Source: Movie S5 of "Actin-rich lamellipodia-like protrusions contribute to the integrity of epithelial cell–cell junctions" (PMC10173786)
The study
The authors use electron microscopy, live imaging and proteomics on cultured MDCK cells (dog kidney epithelium) to ask how MTSS1, a membrane-binding I-BAR domain protein, and the actin cytoskeleton are organised at cell–cell junctions.

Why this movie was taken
It is one of three linked movies (F-actin alone, MTSS1 alone, both together) of live MDCK cells in a confluent monolayer. This one is listed as the F-actin channel, shown in greyscale. It probably shows mCherry-LifeAct, which binds F-actin, in cells that also express EGFP-MTSS1; the frames carry no channel label. No drug treatment is mentioned. Confocal microscopy at 37 °C, single panel. Neighbouring cells that express little or no marker may be dark. The printed clock, read as minutes:seconds, runs from 00:00 to 04:40 in the usable frames. The movie has no scale bar.

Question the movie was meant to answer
How is F-actin distributed in these cells, particularly where they meet, and does its arrangement change over a few minutes?

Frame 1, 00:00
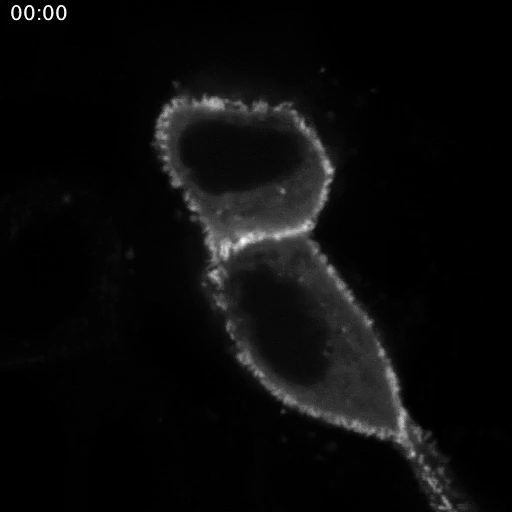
Two neighbouring MDCK cells in a confluent epithelium carry the marker, and a beaded strip beyond the tapered end of the lower cell belongs to at least one more labelled cell. The dark surroundings are neighbours expressing little of it; one shows a very faint outline. In such epithelia, E-cadherin joins adjacent cells and catenins couple it to cortical actin. Actin assembly can push the membrane outward while myosin pulls along it, so a contact can stay sealed yet keep remodelling. I-BAR proteins such as MTSS1 bind phosphoinositide-rich membrane and favour outward-curved protrusions, so the movie asks whether junctional actin is a static belt or a renewing set of small structures.

At the start, the marker, presumably LifeAct on F-actin, is concentrated at the cell edges, above a weaker cytoplasmic haze that is probably unbound probe. Dark nuclei and the absence of stress fibres suggest a plane through the cell body, above the base. The edge is a row of short bumps and strokes, coarsest along the upper cell's outer borders. Where dark neighbours contribute no signal, these are the labelled cell's own actin, probably in protrusions pushing against or into the neighbour; small sheets cut crosswise by the section would look like spikes too. The border between the two labelled cells is brighter, at least partly because both cortices add up there. It is already uneven: one end is thin and smooth, the other broad, with two dense actin patches parted by a shallow dimmer gap. One frame cannot show turnover.

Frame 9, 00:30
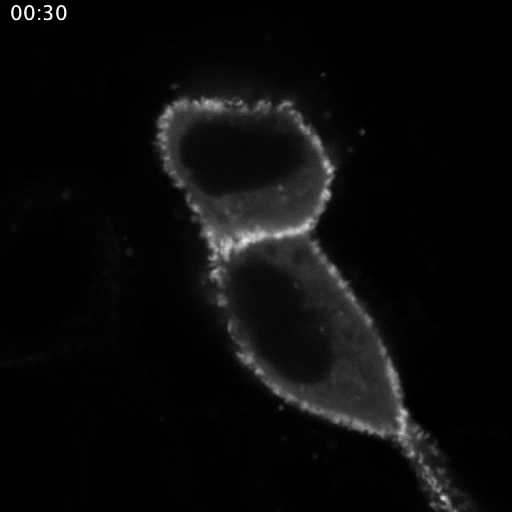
Both labelled cells keep their outlines and shared contact while the actin along their edges changes in its fine detail within tens of seconds. On the upper cell's far border, a dense actin cluster becomes less compact and about a tenth dimmer, small looped or hooked profiles appear beside it, and neighbouring spikes change shape. Most of the border pattern is nevertheless still recognisable after 30 s. This argues against a wholly static belt, but also against wholesale replacement: small actin protrusions probably extend, bend and retract through local assembly and disassembly, while adhesion holds the overall contact in place. Myosin pulling could contribute, though nothing here reports it. Lateral movement, or tilting in and out of the optical section, could also contribute, so these frames do not measure filament turnover.

The border between the labelled cells stays bright, with only small shifts in its texture. Faint cytoplasmic puncta change position or disappear, possibly vesicles carrying actin or probe. The lower cell's nucleus gains a slightly broader profile toward the shared contact, perhaps from a small nuclear movement or focus drift.

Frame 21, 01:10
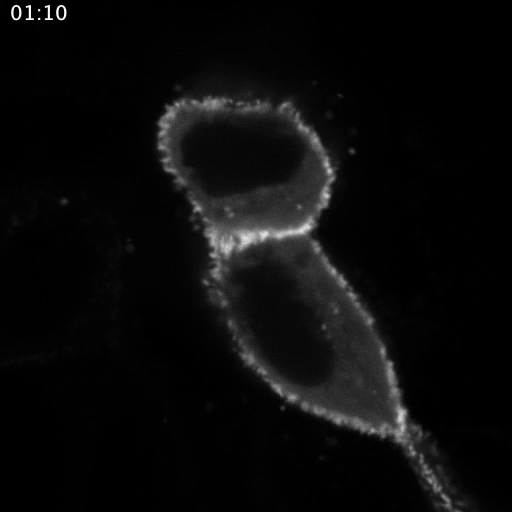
The cells keep remodelling actin along their borders without shifting the contacts themselves, so the junction's position outlasts the small structures that line it. On the upper cell's far border, the loops and hooks seen at 00:30 flatten into a lower, finer fringe, while the dense cluster persists but dims by about a fifth. Below the shared contact, coarse clumps on the lower cell's edge give way to smaller, more dispersed spots. Many individual protrusions therefore probably last only tens of seconds, through actin disassembly, retraction or tilting out of the plane.

The shared border gains actin in one place: a third bright lobe builds up between the two patches and the smooth end, rising by about a fifth from 00:30 to 01:10, probably a new or thickening protrusion or fold. One end stays a thin, smooth line, while the other is a broader fringe of short actin strands within the two patches, clearest at 01:10. There the two membranes may interdigitate or run obliquely through the section.

The lower cell's nucleus keeps the slightly larger profile it had at 00:30. Puncta near both nuclei are probably mobile vesicles.

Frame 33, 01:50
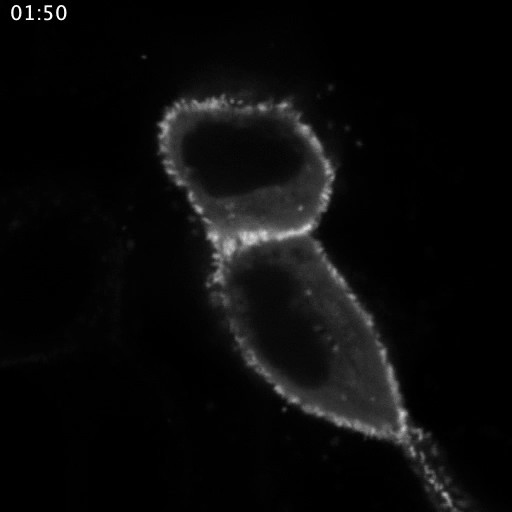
The two labelled cells sharpen the outline of their existing actin patches while keeping the contact itself in place. The two patches have been there since 00:00; within them short strands blend into more even masses, and the gap between them darkens by nearly a fifth, mostly between 01:30 and 01:40, while the patches gain no brightness. The actin that partly bridged the gap has probably disassembled, withdrawn or tilted out of the plane, so this is separation of standing structures and not recruitment of new ones. The opposite end stays a thin, smooth line. With both cells labelled, the patches cannot be assigned to either one.

Just below this contact, a spot lying off the lower cell's edge joins it around 01:30, making a coarser outward spur, clearest around 01:40 and still present as a clump at 01:50. Clumping is therefore recurrent here, not a one-way loss. On the upper cell's far border, the dense cluster raises a spike from its margin by 01:50.

Cytoplasm begins to indent the side of the lower cell's nucleus next to the puncta; its profile has lost about a tenth of its area since 01:10 while the upper nucleus has not shrunk, so a focus shift common to both cells is unlikely to explain it alone. Some puncta in the lower cell shift, but one in the upper cell near the contact barely moves, so not all are mobile.

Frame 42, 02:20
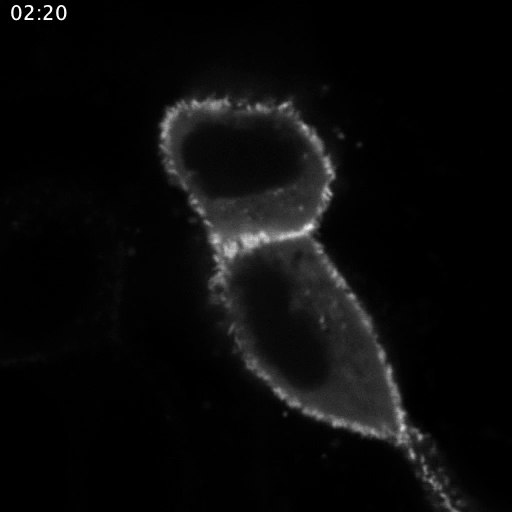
The cells now show two rates of actin remodelling. In the shared contact, the two thick patches and the gap between them persist from 01:50 to 02:20 with only small changes in outline, as they have in place since the start, perhaps because adhesion and interlocked membranes from both cells stabilise them. The smooth end stays thin, but the corner where it meets the neighbouring cell gains a bright actin knot, about a sixth brighter by 02:10, so this end is not inert.

Outer protrusions change faster. On the upper cell's far border, the spike from the dense cluster stands tallest at 02:00 and is shorter by 02:20, a rise and fall within about 30 s. On its flank nearer the contact, the rim splits into a comb of parallel slanted strands. Below the contact, by 02:10 to 02:20 the lower cell's clump opens into a small loop around a dark centre, and farther along the rim breaks into separate slanted strands. The loop could be a protrusion curling back, or a fold cut across by the optical section; its dark core may be unlabelled neighbour.

The dent in the lower cell's nucleus is now a distinct notch. Beside it, separate puncta give way to short elongated profiles, probably vesicles moving or clustering. Dark round spots near the contact exclude the probe and are probably vacuoles or other organelles.

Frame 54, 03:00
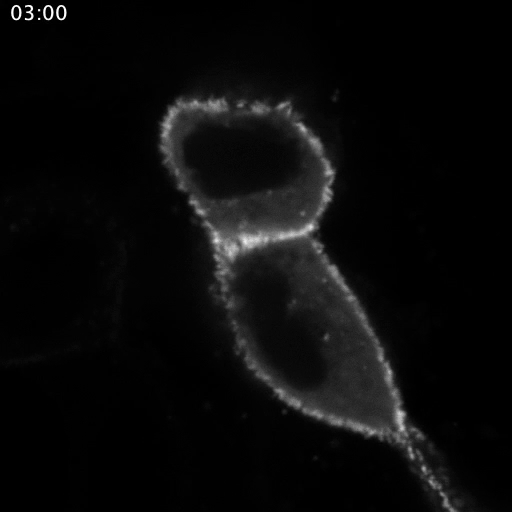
The cells change the inner texture of the actin in their shared contact without moving the contact. The patch nearest its broad end holds its form until about 02:30, then becomes streaked and loses signal along its outer side by 03:00, though its core stays as bright. The neighbouring patch brightens by about a tenth while the lobe beside it, toward the smooth end, fades and begins to merge with it. The patches therefore outlast single spikes, while bundled protrusions or folds inside them probably separate and rejoin as actin turns over; tilting out of the section could look similar. The knot at the smooth end's corner fades by about a tenth.

The lower cell's loop is still clear at 02:30, then fades to a faint remnant, consistent with a protrusion collapsing or leaving the plane. Meanwhile the upper cell's far border coarsens into separate clumps with gaps, one holding an isolated actin spot, perhaps the tip of a protrusion whose base lies outside the section. Assembly and loss proceed locally, out of step.

The lower cell's nuclear notch persists, and the profile is nearly a fifth smaller than at 01:10. Beside it, puncta pair, form a small ring around 02:50 and are a single compact spot by 03:00, probably clustering vesicles. The upper cell's punctum near the contact stays put.

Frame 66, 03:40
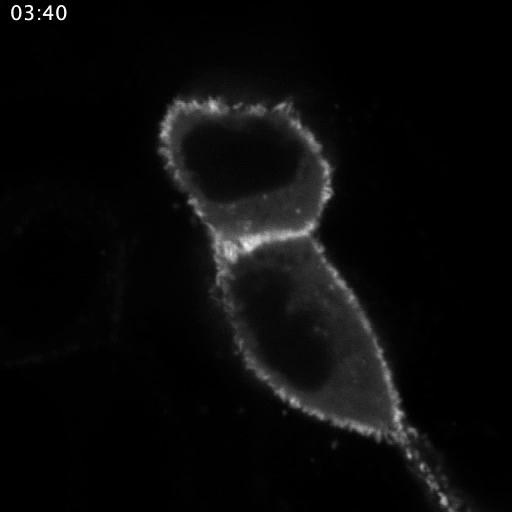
The two cells firm up the actin patch that had become streaked in their shared contact, so loosening there was reversible. Its strands draw together from about 03:10, and it is about a tenth brighter by 03:20 before easing; its neighbour brightens too and absorbs the lobe beside it into one wedge. By 03:30 to 03:40 the two patches flank the same narrow dimmer gap. Local adhesion or membrane folding probably marks a site where actin protrusions repeatedly bundle and separate. Focus may contribute, since the upper cell's nuclear edge is somewhat sharper than before 02:30. The knot at the smooth end's corner fades by about a sixth, so actin is lost at one end of the contact while the other gains.

The lower cell's edge just below loses its brighter spots to fine hooks and open strands, probably thin protrusions or folds. On the upper cell's far border, the clumps and gaps largely keep their positions for 40 s, so some peripheral actin lasts longer than single spikes. The dense cluster narrows to a brighter core, the isolated spot in the gap stretches into a slanted streak, and strands at the corner on the smooth-end side splay apart.

Beside the lower cell's nucleus, the compact spot persists until about 03:30, then gives way to fainter puncta, so the suggested vesicle clustering was temporary.

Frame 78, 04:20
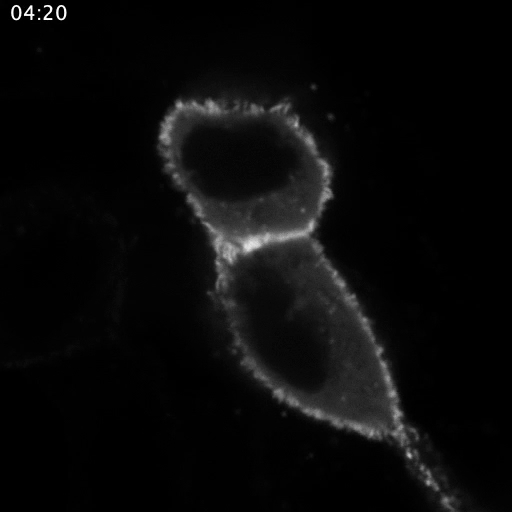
The two cells keep their shared contact in place while its two actin patches behave differently. The patch farther from the contact's broad end stays compact and bright from 03:40 to 04:20, while the one nearest that end loses about a tenth of its brightness and turns from a dense clump into short strands, most clearly by 04:20. The same patch became streaked earlier, so its strands probably separate repeatedly through local turnover or membrane movement, while its neighbour is better stabilised. Tilting of folds through the section remains possible.

The upper cell pushes out a small triangular flap on its flank, clearest at 04:00, where a comb of parallel strands has stood since about 02:20. Its shape suggests a narrow sheet with actin ribs, closer to a small lamellipodium than to separate filopodia. On the far border, slanted strands fill the main gap between clumps by about 04:00 to 04:20, making a stretch of fine, separate spikes, so the gap was also temporary. The dense cluster's bright core fades, while the corner on the smooth-end side keeps its slanted strands.

Below the contact, the lower cell's open hooks gather into a small curl around 04:00, which remains as a narrow arch; just beyond it a separate outward spike appears. Nothing suggests that the cells are coordinating these changes across their borders.

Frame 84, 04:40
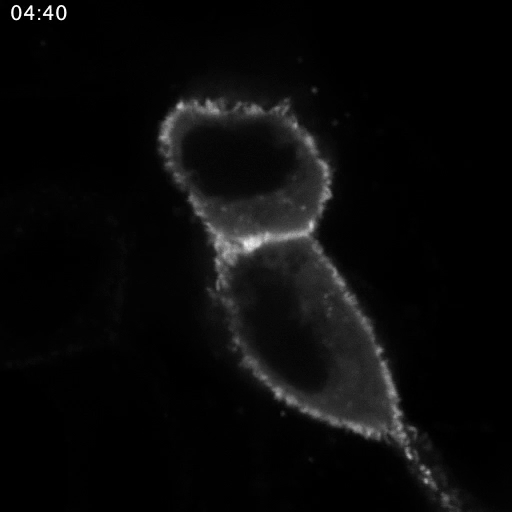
The two cells end the movie with the same contact still in place and its actin still rearranging. In the patch nearest the broad end, the strands lose contrast and about a tenth of their brightness, blending into a softer fringe, and the gap beside it is partly bridged along the upper cell's side. The neighbouring patch stays compact and bright, which supports its being the better stabilised of the two, probably by adhesion or interlocked membrane.

On the upper cell's far border, the fine spikes regroup by 04:40 into clumps separated by notches, while the corner on the smooth-end side keeps its slanted strands and the opposite corner gains a bright spot. Clumping therefore recurs here too, probably as neighbouring protrusions lean together and separate while their actin turns over. The flap on the upper cell's flank is lower but still there. Below the contact, the lower cell keeps its thin outward spike, and its nucleus keeps an uneven, notched side.

Over nearly five minutes, then, cortical actin forms a persistent but uneven border: some sites hold actin throughout, while the fine structures within and between them come and go. Slight focus drift, and the lack of a turnover measurement, leave filament lifetimes unresolved, and this channel alone cannot show MTSS1's role.

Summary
MDCK cells hold stable borders whose fine actin structures keep changing. Here two labelled cells keep their outlines and shared contact from 00:00 to 04:40, while the presumed LifeAct signal along their edges changes in detail within tens of seconds. Spikes, loops, flaps and clumps appear and disappear, probably as actin assembles and disassembles in small protrusions while cadherin adhesion holds the membranes together. Change is gradual: the pattern along the outer border stays strongly correlated after 30 s (about 0.8) and falls to about half after two minutes.

In the shared contact, one end stays thin and smooth. The broad end holds two actin patches throughout. The gap between them deepens by 01:40. The patch nearest the broad end becomes streaked by 03:00, firms up by 03:20 and loosens from 04:20, while its neighbour absorbs an adjoining lobe and stays compact. The corner at the smooth end gains a knot at 02:10 that fades by 03:40. The upper cell raises a spike at 02:00 and a ribbed flap on its flank at 04:00; the lower cell's edge forms a loop (02:20), then hooks (03:40) and an arch. From about 01:50, cytoplasm notches the lower cell's nucleus. These changes are local and show no obvious coordination.

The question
The movie answers this partly. It shows distribution clearly: F-actin is concentrated at cell borders as an uneven row of small protrusions or folds, and is brightest where the two labelled cells meet, at least partly because two cortices overlap (00:00). It also shows rearrangement over minutes: compare 00:00, 01:10, 02:20, 03:40 and 04:40, where texture changes but the contact and its main patches stay in place.

It cannot give filament lifetimes, changes faster than its 10 s interval, or which cell owns actin in the shared contact, and cannot fully separate remodelling from tilting or slight focus drift. The linked two-marker movie supports the probe's identity, and MTSS1 there follows this actin closely along the contact (correlation about 0.9), which is not a test of its role. In the paper's other LifeAct movies, borders are uneven in control cells but nearly smooth with the Arp2/3 inhibitor CK-666, consistent with branched actin building these structures; the cells and optical sections differ. The supplement calls them lamellipodia-like protrusions. Small Arp2/3-driven lamellipodia that remake adhesion at standing junctions are known in endothelium (PMC7815704).

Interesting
1. Two actin patches keep their places in the shared contact for the whole movie while their inner strands bundle and separate (00:00, 03:00, 03:20, 04:20). A stable adhesion or membrane fold may mark each site. High confidence in the persistence, low in the cause. Test with tagged E-cadherin, fast z-stacks and photobleaching.

2. The same contact has a smooth end and a fringed end throughout. Tension or membrane interdigitation may differ along it, or the fringed end may lie oblique to the section. High confidence in the difference, low in the cause. Test with z-stacks, laser cuts at each end and correlative electron microscopy.

3. Faint spots lie outside the labelled cells, and their positions differ between frames (01:10, 02:20, 04:40). They have no clear match in the linked MTSS1 movie, although the border carries both markers. This weakens the idea that neighbours hold intact pieces of MTSS1-rich protrusions, but degraded pieces, which could keep the more acid-resistant mCherry and lose EGFP, weak expression, autofluorescence or debris remain possible. Low confidence. Test by mixing cells with differently coloured membrane and actin markers, with unlabelled controls and an endocytosis inhibitor.

4. The lower cell's nuclear profile shrinks by nearly a fifth from 01:10 to 03:00 as a notch forms beside moving puncta, while the upper nucleus changes little. Cytoplasm or organelles may be pressing on it, or it may be turning in the section. Moderate confidence in the change, low in the cause. Test with a nuclear-envelope marker and z-stacks.

